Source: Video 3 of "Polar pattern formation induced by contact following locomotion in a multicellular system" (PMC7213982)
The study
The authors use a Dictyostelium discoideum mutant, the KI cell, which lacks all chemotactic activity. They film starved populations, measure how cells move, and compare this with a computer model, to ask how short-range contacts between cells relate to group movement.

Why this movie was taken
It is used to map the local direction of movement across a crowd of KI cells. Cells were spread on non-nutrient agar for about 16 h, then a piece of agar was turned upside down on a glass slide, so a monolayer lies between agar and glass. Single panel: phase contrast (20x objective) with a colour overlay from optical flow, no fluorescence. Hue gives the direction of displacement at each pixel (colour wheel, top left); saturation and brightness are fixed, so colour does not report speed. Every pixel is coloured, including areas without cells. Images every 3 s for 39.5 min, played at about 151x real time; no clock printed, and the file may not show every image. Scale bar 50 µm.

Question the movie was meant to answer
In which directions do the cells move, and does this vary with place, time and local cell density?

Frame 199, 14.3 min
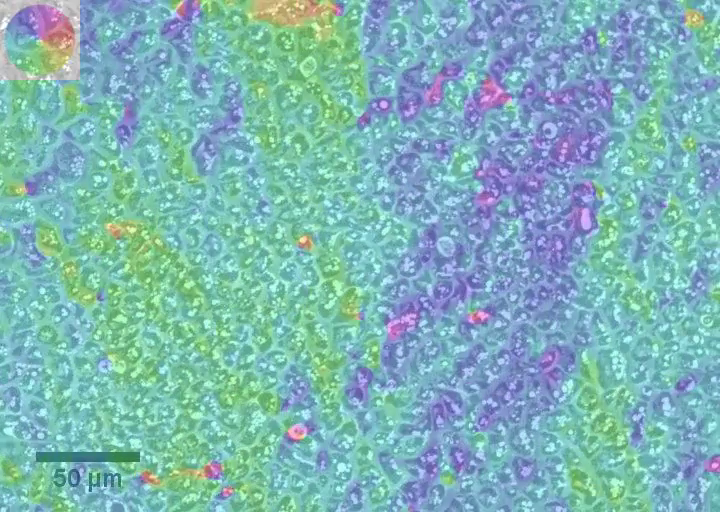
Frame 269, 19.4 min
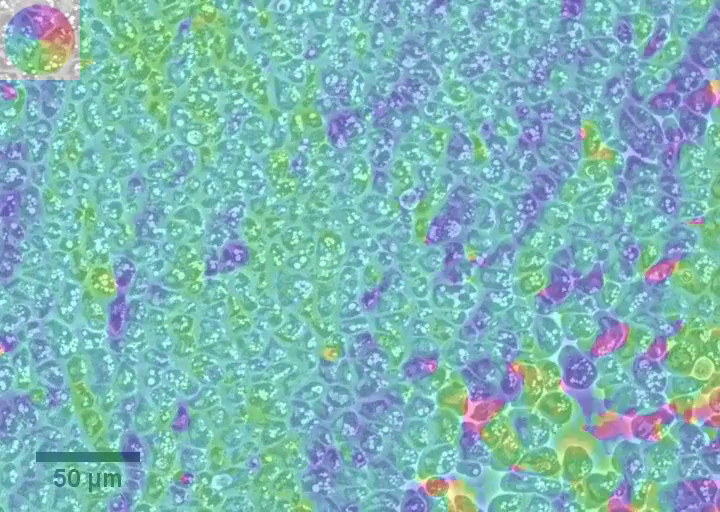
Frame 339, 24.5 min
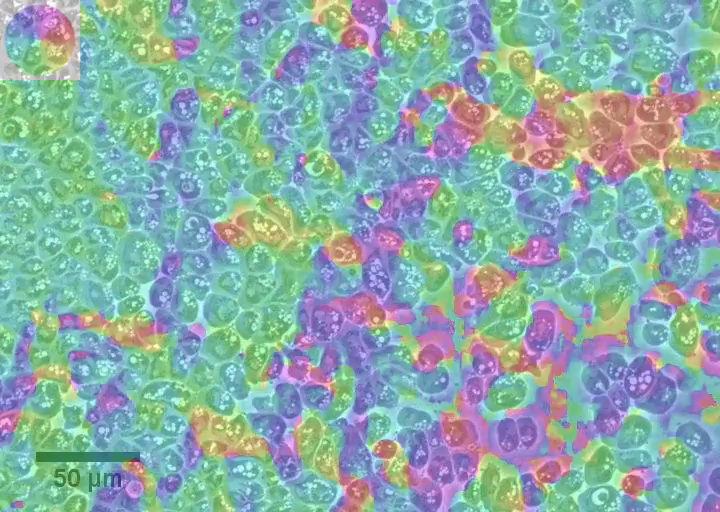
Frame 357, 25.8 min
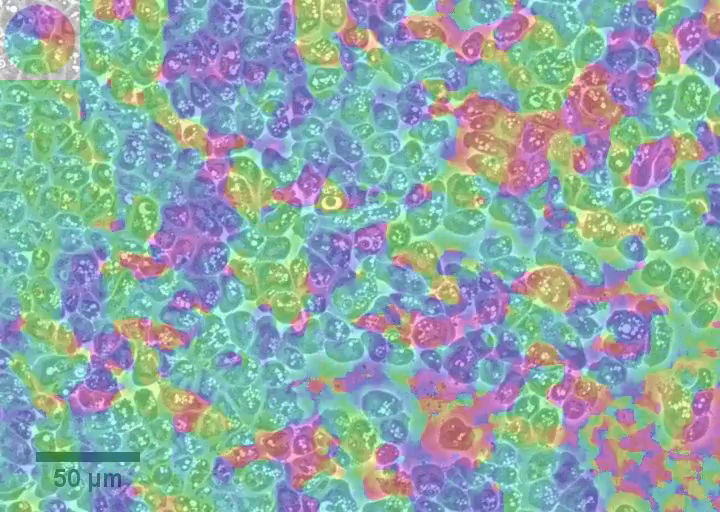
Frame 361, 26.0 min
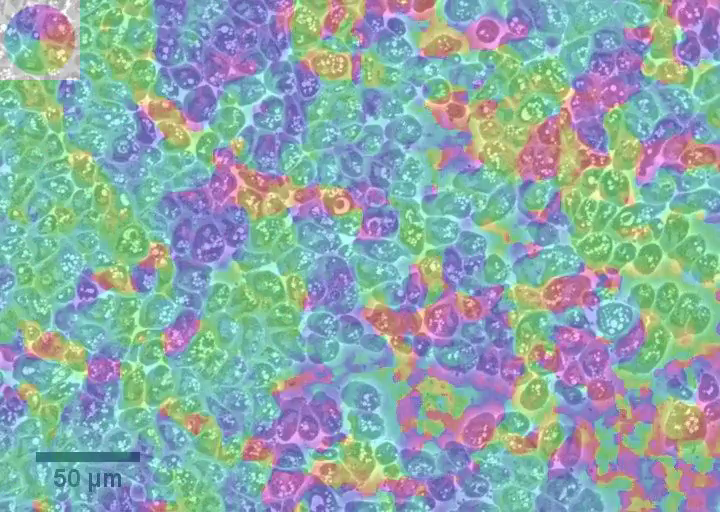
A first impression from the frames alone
Shared heading collapses before the layer opens, so disorder may help cause the loss of density. Seen: at 19.4-21.4 min cells with divergent headings appear along the rear of a still touching layer, and bare substrate with noisy flow becomes extensive only later (about 22.5-26 min). The notes estimate a lag of about 1-3 min in the half the rear reaches last, with packing already loosening. Inference: the usual reading is that low density removes alignment; here the order in time allows the reverse, that cells first disagree and then separate. The molecular or geometric trigger at the rear is unknown.

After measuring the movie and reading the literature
Headings scramble before gaps open, not before thinning
At the back of two filmed bands of slime-mould cells, bare gaps spread a minute or two after cells stop sharing a direction, but crowding itself falls at about the same time as the shared direction, so the films do not show which causes which.

First, what could not be settled. Cause needs a perturbation or tracked cells with nuclear counts over several rears; neither is available. The best substitute was run in both directions and came out weakly positive in both, so it does not decide.

The question is whether cells at the back of a travelling Dictyostelium band disagree about direction and only then separate. I took one heading per cell from the printed hue, checked by template matching, segmented cells and masked open substrate.

Part of the description fails. At the lower right, holes are present by 17.6-18.2 min, before the window in which the layer was called closed. Off-direction cells are about three to six times commoner within 12 um of a hole than 48-96 um away.

Part holds. Gaps half-open after heading half-falls in 33 of 49 tiles, 13 reversed. This comes from the mid/left field, 24 of 28; on the right it is 9 of 21, with 11 reversed. In Video 2, the one other experimental band measured, gaps trail heading by 37 um (11-67), about 1.2 min.

Crowding does not follow suit. Cell number and heading split 21 to 22 with 6 ties, and cells enlarge before heading falls in 31 of 49. In Video 2 the cell count offset includes zero. The order also depends on place: direction leads number in 17 of 28 mid/left tiles, number leads in 14 of 21 right tiles. The authors' simulation has density falling first. Tiles overlap and come from one band.

The event test compared 209 dissenting cells in closed tissue with matched aligned neighbours. After 2.2 min 76 had more gap nearby and 45 less, an excess of 1.4% of local area that vanished by 3.9 min. The reverse test, cells beside gaps, gave later dissent in 131 pairs against 110. Positive controls worked, though gap persistence was weak by 2.2 min. An association runs both ways.

Conservation of cells ties density to mean forward drift in a steady band, so near-simultaneity is expected whichever drives the other (inference).

The source paper, the nearest known work, says the band disassembles at the back, plots order and bead number in 119 um bins, and speculates that direction decorrelates from front to end. The earlier soliton paper reports rear cells reverting to random motion.

What remains new is small: in two bands, visible gaps trail loss of heading, with no overall trailing of cell number. That disorder causes thinning is untested.

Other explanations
(a) Disorder first, then separation: about 20%. For: 17 of 28 mid/left tiles; of 209 dissenting cells >14 um from any gap (17-24 min), 76 had more gap 2.2 min later than a matched aligned neighbour, 45 less, the rest tied; mean excess 0.014 of local area. The excess is gone by 3.9 min. The CI [0.011,0.019] rests on 3 time blocks and is not reliable. Against: earlier draw of the same test, 20-24 min, +0.011 at 2.2 min, and no difference at 24-28 min (398 events); 14 of 21 right tiles; simulation.
(b) Separation first, then disorder: about 15%. For: the reverse test also gives a small effect: aligned cells beside gaps later have more dissent around them (+0.024 at 0.9 min, +0.018 at 2.2 min; 131 pairs higher, 110 lower of 290); dissent concentrated beside holes. Against: gaps lag heading in 33 of 49 tiles.
Positive controls for both tests worked: dissent predicts dissent (+0.09 at 0.9 min; 123 vs 83 of 213), gap predicts gap (+0.026 at 0.4 min, though 79 vs 74 of 302 at 2.2 min, i.e. power is low by then). Both directions are weakly positive, so they do not separate (a) from (b).
(c) Flow artefact: about 5%. Only about half of cells matched well in the template check.

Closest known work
PMC7213982 (opened), nearest: same bands; order and density co-plotted, decorrelation speculated; no timing. PMC3725511 (opened, passages): KI cells at the rear are left behind and revert to random motion; no order of events found. PMC13710842 (opened, passages): KI bands with order 0.85-0.90, most gaps between bands 0.53-0.54 (one 0.80); cells released at the trailing edge; no lag in passages found. Left as new: only the measured delay of open gaps behind loss of heading, in two bands, with no matching delay in cell number.

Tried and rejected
Iterative Lucas-Kanade headings, rejected: smoothed over reversed cells. First gap thresholds replaced by halo plus flat-texture mask. 3-SD onsets depend on each signal's noise. Sigmoid plane fit to gap area failed and left the first rear-frame profile empty; redone. First event test lacked controls; rerun with two positive controls and the reverse direction.

